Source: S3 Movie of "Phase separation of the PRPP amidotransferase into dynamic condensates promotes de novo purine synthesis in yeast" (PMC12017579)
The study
The authors study Ade4, the yeast PRPP amidotransferase, which catalyses the first step of de novo purine synthesis. They tag it with a fluorescent protein and film living Saccharomyces cerevisiae cells to see where it is in the cell and how this relates to the adenine in the medium.

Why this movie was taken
It is the mock control for movies in which adenine is removed. Cells expressing Ade4 tagged with monomeric NeonGreen (Ade4-mNG) were grown in medium with 0.02 mg/mL adenine, then washed at t = 0 with medium containing the same adenine concentration, so adenine was never taken away. Single panel. The colours are not explained in the caption; magenta is probably the Ade4-mNG signal and cyan probably a transmitted-light image showing cell outlines. The printed clock is in minutes after the wash, from 3 to 59 min; 15 frames, so about 4 min apart if evenly spaced. Scale bar 5 µm.

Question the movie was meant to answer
How is Ade4-mNG distributed in the cells over about an hour after a wash that leaves adenine unchanged, and does that distribution change?

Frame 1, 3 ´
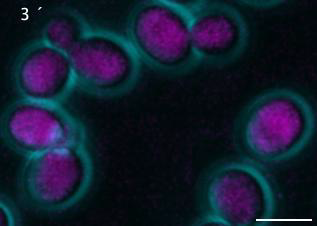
These budding yeast cells have adenine available and hold Ade4 dispersed through their interiors, with no bright Ade4-mNG assemblies 3 min after the wash. Ade4 commits PRPP and glutamine to de novo purine synthesis by making phosphoribosylamine. In yeast generally, cells supplied with adenine import it and salvage it to AMP using more PRPP; the resulting purine nucleotides inhibit Ade4, and a well-supplied pathway also lowers ADE gene expression. The cells therefore probably have little need for the de novo route now, though Ade4-mNG reports where the enzyme is, not how active it is.

Earlier work found that Ade4 gathers into cytoplasmic foci when yeast lack adenine. This control tests whether washing and imaging alone can trigger that, since the adenine concentration stays the same.

Each cell carries a fine-grained, roughly even Ade4-mNG signal, the larger cell and its attached smaller neighbour at the top alike, as expected if most of the enzyme is soluble or in complexes too small to resolve. Cells differ in brightness, probably through expression level or focal position. The pale patches where two cells meet at the left coincide with the transmitted-light signal, so they are not good evidence of Ade4 clusters.

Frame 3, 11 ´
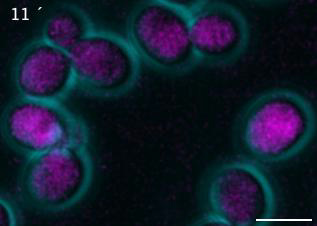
Ade4 is still dispersed 11 min after the wash: no cell has gathered Ade4-mNG into a discrete bright focus. Fresh medium, flow and handling have therefore not triggered visible assembly so far, consistent with continued adenine uptake keeping purine nucleotides sufficient, though the movie does not measure those pools.

The signal has become less even between and within cells. The isolated cell at the right and the upper cell of the touching pair at the left are brighter, while the cell joined to the small one at the upper left and the lowest cell at the right have dimmed. The larger cell of the top pair is now fainter on the side away from its neighbour. These broad, opposite shifts probably reflect focal drift, some bleaching and perhaps organelles such as the vacuole displacing cytosol, rather than regulated changes in enzyme amount. The fine grain changes from frame to frame, so it is more likely noise than small Ade4 assemblies.

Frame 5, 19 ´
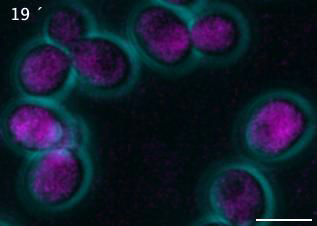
Ade4 remains dispersed at 19 min: no cell has formed a discrete bright focus, so the same-adenine wash still has not produced visible assembly. Brighter areas in the upper cell of the left touching pair are broad and shift within minutes, unlike a persistent compact cluster.

What has become clearer is where Ade4 is scarce. The larger cell of the top pair has a dim region on the side away from its neighbour, already visible at 11 min and now more distinct. The larger cell of the upper-left pair and the lowest cell at the right also show rounded dim areas. These are probably vacuoles, which would exclude a cytosolic enzyme; the nucleus is another candidate if tagged Ade4 is kept out of it, and no organelle marker decides between them.

The small cell at the upper left is growing. Its outline encloses about 30% more area than at 3 min while its larger partner has not changed, as expected for a bud enlarging on its mother, so these cells are still growing after the wash. Its Ade4-mNG rose at 11 min and is now lower, which focus or dilution by growth could explain; it is not evidence of Ade4 loss.

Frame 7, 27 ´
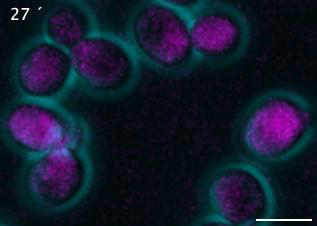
Ade4 stays dispersed through 27 min, with no persistent compact focus in any cell, so these adenine-supplied yeast still show no sign of the assembly seen on adenine removal.

The new development is that the isolated cell at the right may be starting a bud. A small bump carrying faint Ade4-mNG projects from its side at 27 min and was not evident at 23 min. In budding yeast, Cdc42 directs actin-based secretion to one site at the start of a division cycle, and cytosol flows into the growing bud, so a soluble enzyme would enter with it. One frame is not enough to be sure; if it is a bud, it should enlarge. It would suggest that the wash has not stopped growth.

The dim region in the larger cell of the top pair has persisted and become more distinct, which supports a vacuole excluding Ade4. Dim areas in the lower cells at left and right change shape or position, which organelle movement or focus could explain.

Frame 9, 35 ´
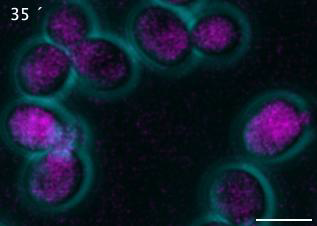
Ade4 remains dispersed at 35 min, so more than half an hour after the wash these adenine-supplied cells still show no lasting assembly. The larger cell of the top pair had a brighter patch beside its neighbour at 31 min, but it was broad and gone by 35 min, more like uneven cytosol or noise than a stable focus.

The isolated cell at the right now has a clearer side projection containing Ade4-mNG, about 1 µm across, which strengthens the bud interpretation. It was faint at 31 min, so focus affects its visibility and steady enlargement is not yet shown. The rounded outline beside the left touching cells has been there since the first frame and has not enlarged clearly since 19 min; its faint Ade4-mNG is no stronger than at 15 min. It could be a small cell or bud lying out of focus, but it does not behave like a newly growing one.

The small upper-left cell has brightened again, supporting focus over Ade4 loss for its earlier dimming, and has kept enlarging, to about 40% more outlined area than at 3 min. Its signal now nearly joins that of its larger partner, whose dim region is sharper, probably a vacuole coming into focus.

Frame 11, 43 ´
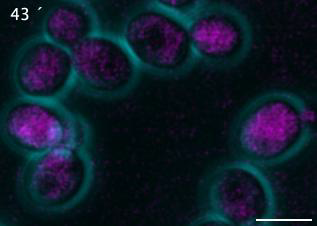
Ade4 is still dispersed at 43 min, with no lasting compact focus. The bright area in the upper cell of the left touching pair has changed place since 35 min and stays broad, so it does not behave like a stable assembly.

The main change is mechanical: between 39 and 43 min the larger cell of the top pair abruptly turned by about 25° and moved roughly half a micrometre toward the upper-left pair, while keeping its smaller neighbour beside it. Either the two have loosened from each other, as mother and daughter do once their septum is digested, or a crowding cell pushed it; the frames cannot tell. Its Ade4-mNG now curves around a dark interior region, but because the cell has turned, the vacuole that probably makes it need not have moved inside the cell. The lower cell of the left pair has a rounded dim area, clear at 39 min and still present, probably also a vacuole.

The isolated cell's side projection still contains Ade4-mNG and now looks like a distinct lobe beyond a darker gap, as expected for a bud with a narrow neck, though an adjoining small cell is possible. The rounded outline beside the left pair is unchanged in size and holds less Ade4-mNG than at 35 min. The upper-left pair's signals have separated again, so their near-joining was probably focus-dependent.

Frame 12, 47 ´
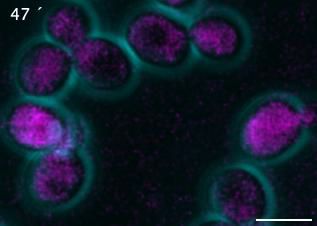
Ade4 remains dispersed at 47 min, with no compact focus. The upper cell of the left pair is brighter, but across much of its interior, so focus probably explains this better than assembly.

The isolated cell now shows cytoplasm that looks continuous with its side projection: Ade4-mNG tapers from the cell body into the lobe, bridging the gap seen at 43 min. This favours a bud over a separate adjoining cell, since soluble enzyme can pass through an open bud neck. The lobe has not clearly grown since 43 min, so growth rate cannot be judged.

The upper-left pair's signals have joined again at the same place. Focus may decide when the bridge is visible, but its return there suggests that this too is a mother and bud still sharing cytoplasm.

Ade4-mNG now surrounds the dark interior of the larger top cell more completely, as expected around a vacuole, while the lower left cell's dim area is less distinct.

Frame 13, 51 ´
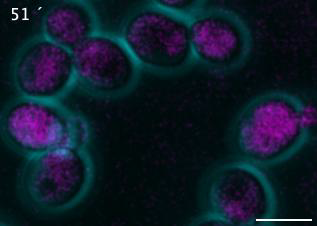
Ade4 remains dispersed at 51 min, and no compact focus has appeared in these adenine-supplied cells. The upper cell of the left pair has lost some of its 47 min brightness without leaving any cluster, so that rise was probably focus or noise.

The isolated cell's side lobe now looks broader and carries more Ade4-mNG, as expected if a bud is growing and filling with cytosol. The frame edge cuts it off and focus still varies, so one step does not give a growth rate.

Ade4 exclusion is sharper in the lower left cell, where a small round dark area lies near its outer side, probably a vacuole that has moved or come into focus. In the larger top cell the enzyme no longer surrounds the dark interior so evenly and is strongest toward its neighbour, consistent with a vacuole shifting relative to the focal plane.

The upper-left pair's bridge has faded again, so shared cytoplasm there remains unproven.

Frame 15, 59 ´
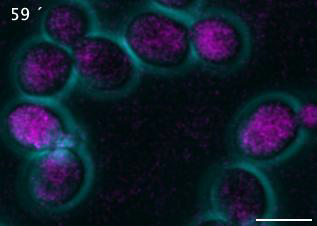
Ade4 ends the hour as it began, dispersed through the cytosol of these adenine-supplied cells. The upper cell of the left pair has a few brighter grains, but they are new in this last frame, tiny and far weaker than the foci in the paper's adenine-removal movies, so noise explains them better than assembly. In those movies foci appear by 11 min after the wash and stay numerous; here the same handling with adenine kept in gives none that last. Washing and imaging alone therefore did not drive visible clustering, which supports attributing the foci to the loss of adenine. Assemblies too small to resolve or out of focus could still be missed.

The isolated cell's side lobe is now rounder, about 1.7 µm across and evenly filled with Ade4-mNG, beyond a narrow, dim neck. Compared with the faint bump at 27 min, this supports a growing bud receiving soluble enzyme, and so a cell that is still proliferating. The small upper-left cell has also grown, to about half as much area again as at 3 min, beside a partner of constant size.

Ade4-mNG now covers the former dark area in the larger top cell, as expected if a vacuole moved or left focus, and only partly fills that in the lower left cell; the larger cell of the upper-left pair still has its dark region. By 55 min the rounded outline beside the left pair was gone and the transmitted-light signal between those two cells was brighter, so whatever lay there shifted rather than divided.

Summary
Ade4 commits PRPP and glutamine to de novo purine synthesis. Yeast given adenine can instead salvage it to AMP, and the resulting nucleotides inhibit Ade4 [PMC6430606]. These cells therefore probably need little de novo flux, though neither flux nor nucleotides were measured. Ade4-mNG was spread through the cells at 3 min and was still dispersed at 59 min. Brighter patches were broad or short-lived, and no compact focus lasted.

What changed was growth, cell position and where cytosol could be seen. The small upper-left cell enlarged steadily, its outlined area rising by about half over the hour while its partner stayed constant, as a bud does on its mother. The isolated cell showed a possible bump at 27 min, a clearer projection about 1 µm wide at 35 min and a rounded lobe about 1.7 µm wide containing Ade4-mNG at 59 min, best read as a new bud receiving soluble enzyme. Growth and budding therefore probably continued after the wash. Between 39 and 43 min the larger top cell abruptly turned and shifted. Rounded areas poor in Ade4, probably vacuoles, became distinct from about 11–19 min; the larger top cell lost its dark area by 59 min, but the larger upper-left cell kept one.

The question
Ade4-mNG is distributed diffusely through the cytoplasm, less densely in probable vacuoles, and does not reorganise into lasting visible foci during the hour after a same-adenine wash. Brightness and texture vary, but broad changes fit focus, bleaching or organelle movement, and the grain, which strengthens as the movie goes on, looks like noise. The 3, 19, 35, 47 and 59 min frames show this; the grains in the upper cell of the left pair at 59 min have no later frame to test them, but are much weaker than true foci.

The movie answers its question clearly for large, in-focus assemblies, but only partly for small, brief or out-of-focus ones. It shows one field with few cells. Alone it only argues against washing and imaging as sufficient triggers. Set beside the paper's two adenine-removal movies, where foci appear by 11 min and stay numerous, it supports loss of adenine as the trigger, in line with earlier reports that Ade4 bodies form reversibly without adenine [PMC3566086].

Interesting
First, two pairs may be near division. The small upper-left cell clearly grows, and its Ade4-mNG repeatedly joins its partner's, then is separate at 59 min; whether it divided is a guess, since joining depends on focus. The top pair's sudden turn at 43 min could be mother–daughter separation, which in yeast follows digestion of the septum [PMC6181423], or a push from a crowding cell. A septin or Myo1 marker, z-stacks and photobleaching across the neck would test both.

Second, cells lose Ade4-mNG signal unequally. The isolated cell and the upper cell of the left pair end near their starting brightness, while the lowest right cell and the larger cells of the top and upper-left pairs lose roughly 40–50%. Uniform bleaching cannot explain the difference; Ade4 amount, age or cell-cycle stage might, but so might focus and vacuole volume. Volume-corrected z-stacks with a constitutive cytosolic reporter would help.

Third, the dim areas become more prominent in several cells. Vacuoles may enlarge, fuse or move after washing, or merely enter focus. Similar dark areas emerge in the adenine-removal movies, so they are unlikely to be specific to adenine supply. Vacuoles are fairly likely, with the nucleus an alternative; a response to the wash is weakly supported. Vph1 and a nuclear marker, with unwashed controls, would separate these.

